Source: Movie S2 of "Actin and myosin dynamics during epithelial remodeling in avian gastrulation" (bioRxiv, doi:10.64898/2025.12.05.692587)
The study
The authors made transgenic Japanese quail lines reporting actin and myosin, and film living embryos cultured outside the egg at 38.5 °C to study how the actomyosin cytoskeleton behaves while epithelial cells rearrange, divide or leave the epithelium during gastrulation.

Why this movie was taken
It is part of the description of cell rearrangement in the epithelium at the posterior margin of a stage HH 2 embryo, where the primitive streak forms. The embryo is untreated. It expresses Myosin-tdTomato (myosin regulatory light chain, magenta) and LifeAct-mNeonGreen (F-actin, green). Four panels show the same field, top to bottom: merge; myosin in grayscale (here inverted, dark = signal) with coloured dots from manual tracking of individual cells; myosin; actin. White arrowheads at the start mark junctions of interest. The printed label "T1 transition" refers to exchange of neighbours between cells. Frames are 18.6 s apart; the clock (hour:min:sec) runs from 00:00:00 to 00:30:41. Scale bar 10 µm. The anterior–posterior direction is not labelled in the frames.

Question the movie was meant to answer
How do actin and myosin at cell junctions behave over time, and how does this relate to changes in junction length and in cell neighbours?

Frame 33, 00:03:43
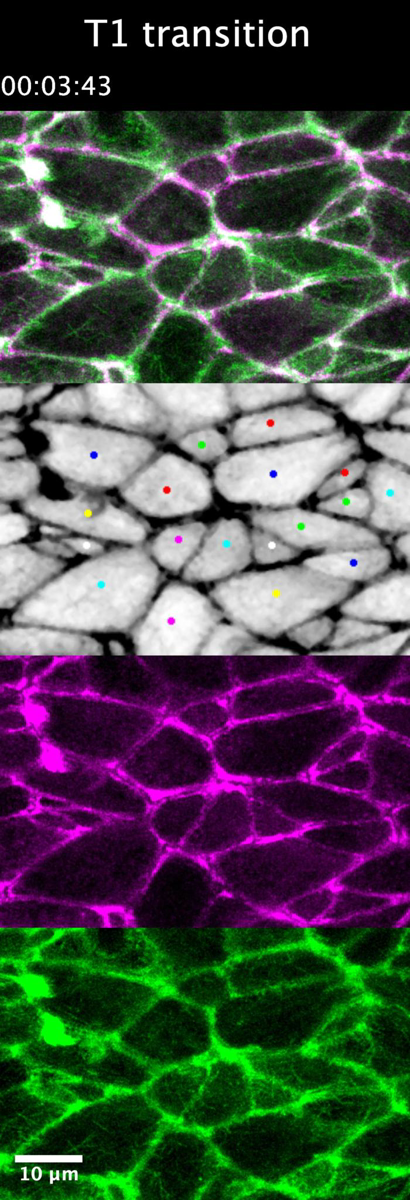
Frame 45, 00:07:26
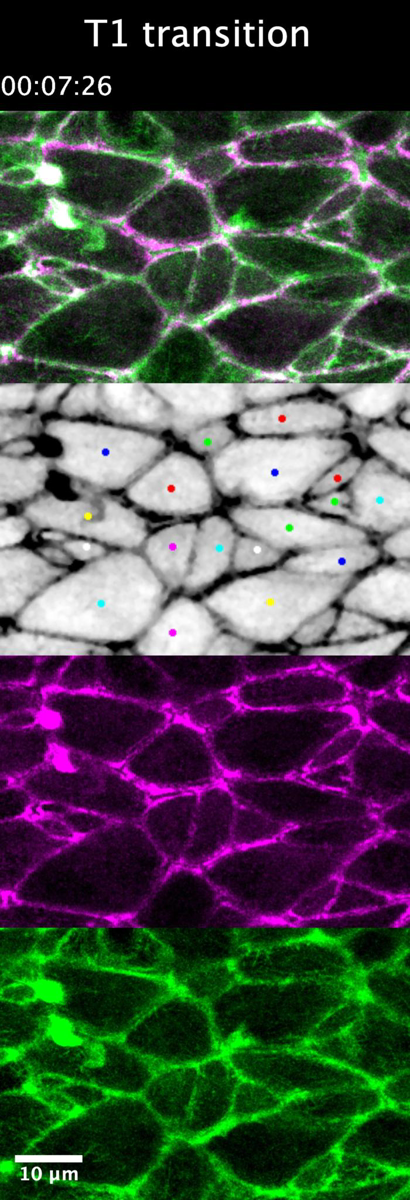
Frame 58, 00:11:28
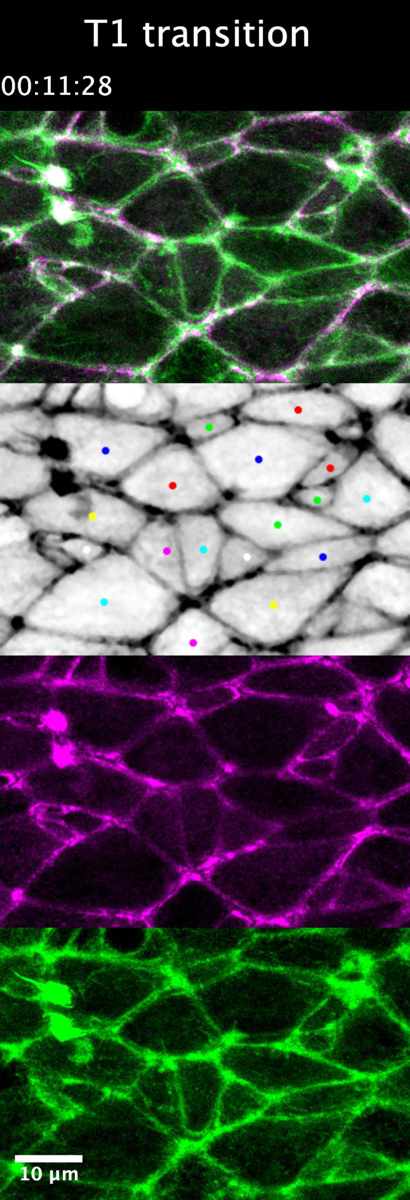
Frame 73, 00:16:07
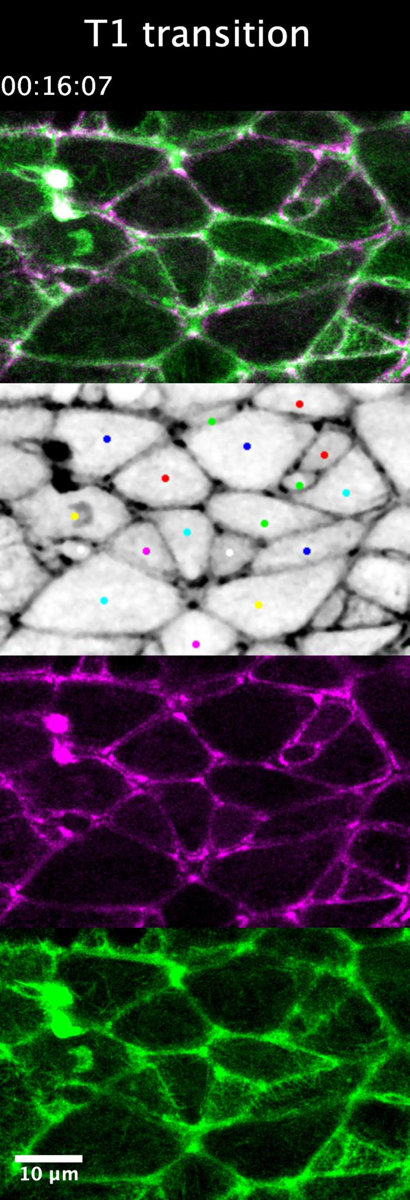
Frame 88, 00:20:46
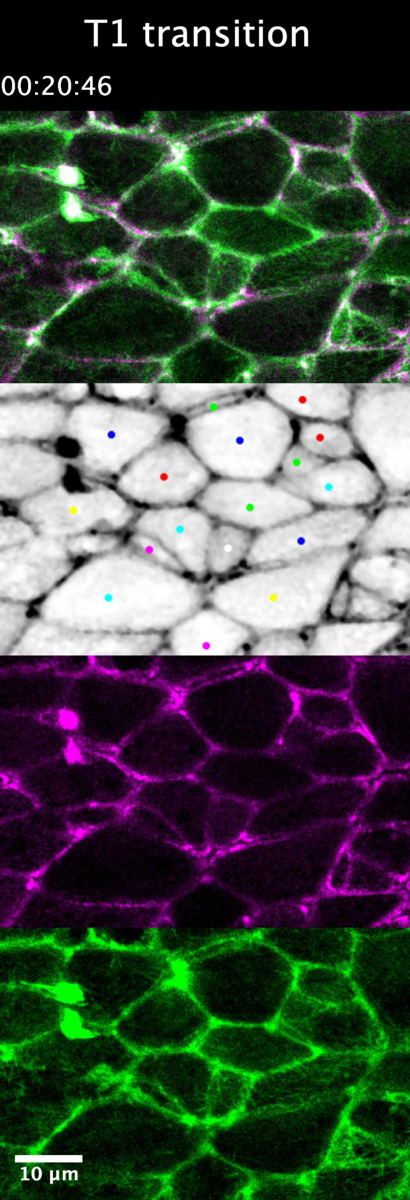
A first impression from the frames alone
A cup-shaped F-actin body arises beside a bright actomyosin body and crosses a cell apex. Seen: by about 01-03 min a grey, actin-rich lobe sits beside the lower bright body, at the upper border of the flank cell. By 15:48-16:44 it is a detached horseshoe in mid-apex. From 17:58 it lies at the opposite border, next to the tiny apices, and it looks ring- or cup-like again at 26-30 min. The notes say it persists but do not describe this transit of several micrometres, mostly within about three minutes. It is visible faintly in the myosin channel and strongly with LifeAct. Known: early embryonic epithelia can clear dying cells with phagocytic cups and actin-rich arms. Inference: the flank cell may be carrying or engulfing a fragment shed near the bright body. A macropinocytic cup, a midbody remnant or debris sliding over the apex are alternatives.

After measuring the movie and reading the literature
An actin-rich cup crosses an epiblast cell surface
In one quail embryo, one cup-shaped body about three micrometres wide, rich in actin and poor in myosin, came off a cell border, crossed the image of one cell's top surface and stayed for about 28 minutes; what it is was not tested, and a bleb or cell fragment is more likely than a cell engulfing debris.

What cannot be tested comes first: Movie S2 has no z-stack, membrane label or cell-death label, so it cannot show whether this body lies above the cell, belongs to it, or holds cargo. The count is one body on one cell in one movie.

The first reader's observation holds. A patch rich in actin and myosin sits on the flank cell's upper border, between a very bright actomyosin body and a vertex. Over about 3 min it spills onto the cell and leaves a LifeAct-rich, myosin-poor ring or horseshoe about 3 µm wide. It is followed for about 28 min. At frames 62-77 it opens to the left, later downwards. From 71 to 84 it moves 3.4 µm, and 3.4-3.9 µm relative to two vertices, so tissue drift does not explain that step. Its centre comes within 0.3 µm of the opposite border, about a third of the approach being the border's own movement, then retreats to about 2.3 µm. Two details need correction: it starts about 6 µm from the bright body's centre, and it moves in more than one step.

What it is remains inferred. I favour a bleb or shed fragment held loosely on the surface (about 50%). Dying epiblast cells here expel actomyosin plaques and fragments apically, and ingressing cells bleb. Beside the one extrusion in Movie S5, LifeAct-positive rings without matching myosin lie over a neighbour in 5 of 24 frames inspected. Movie S4 shows hollow membrane spheres.

Several measurements go against this. The S5 rings are transient, while this cup stays. Between frames 50 and 71 it follows the tissue to within 0.5-0.8 µm, as if attached. It emerges in continuity with a border patch. No persistent cup occurs in 0 of 5 other movies, mostly sampled sparsely. The bright bodies look like post-extrusion remnants, but are unlabelled.

Engulfment by the flank cell is possible (15%) but no cargo, closure or sinking is seen. The bright interior does not discriminate, since blur could fill so small a ring. A tethered living protrusion is as plausible (18%).

The source paper does not describe the body; Fig. 2E-F crops it out. I opened Figs 2-4, not Figs 1 and 5 or the supplementary figure pages. The nearest opened study of epithelial actin cups finds them basal in zebrafish. What is left as new is one long-lived, myosin-poor apical actin cup in an avian epiblast, of unknown identity. A z-stack with membrane and phosphatidylserine reporters would decide.

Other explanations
(1) Living protrusion or tethered bleb of a neighbour at the upper border or of the small apices below (18%). For: continuity with the border patch; co-motion with tissue at 50-71; a faint haze towards a new myosin focus at 102-106. Against: that lower contact comes over 15 min after the cup appears; the cup looks detached in mid-apex at 71-76. (2) Phagocytic cup of the flank cell (15%). For: horseshoe of F-actin, likely dead-cell remnants nearby, long stay on one cell, attachment-like co-motion. Against: no visible cargo, closure or sinking; but an unlabelled target or a slow or failed cup is not excluded. The interior is brighter in LifeAct than the surrounding apex (110-127 against 46-51 at 71-77), which may be blur from a rim only 3 µm wide and so does not discriminate. (3) Macropinocytic cup or ruffle (10%). For: C shape. Against: no expansion-and-closure cycle in 28 min. (4) Midbody remnant (3%): large for one, no division seen here. (5) Focus or registration artefact (2%): whole-field sharpness changes smoothly and two vertices do not share its displacement; but local focus to its left changes from about frame 80. (6) Other (2%).

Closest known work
Source preprint 10.64898/2025.12.05.692587 (opened): same tissue and reporters; apically expelled actomyosin plaques, fragments and blebbing. Left over: one LifeAct-rich, myosin-poor, long-lived cup not described there. PMC13522565 (opened in passages), nearest for the engulfment reading: zebrafish surface epithelium engulfs apoptotic cells with F-actin phagocytic cups and moves them with arms. Same: embryonic epithelium, actin cups, moving targets. Differs: those are basal, with defined apoptotic targets; here the view is apical and no target is shown. Not opened, abstract openings only: PMC8085119 (apoptotic cells in mouse blastocysts eliminated by neighbours), PMC7616836 (macropinocytic cups), PMC10171865 (mouse ingression). Searches in checks returned no avian-epiblast match, within open-access titles and abstracts.

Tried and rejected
Whole-field focus step: sharpness changes smoothly. Pure tissue drift: rejected for frames 71-84 (3.4-3.9 µm relative to two vertices), but accepted for most motion at 50-71 (residual 0.5-0.8 µm). Shedding from the lower bright body: not supported. Yellow tracking dot as reference: abandoned, detection jumped between dots. Threshold reference for the bright bodies: unreliable where they merge, so templates were used. Ring detector over the field: found the cup at 72, 104, 108, 112, 116, missed it at 40, 50, 60, 66 and 76, and fired at many other points; so it fails as a positive control and says nothing about how rare such bodies are. Myosin loss over time: not kept, because of bleaching and overlap with the border patch. A first draft said S5 was examined frame by frame and that the opening turned about 90 degrees; corrected to every second frame of 66-112 and roughly 70 degrees.

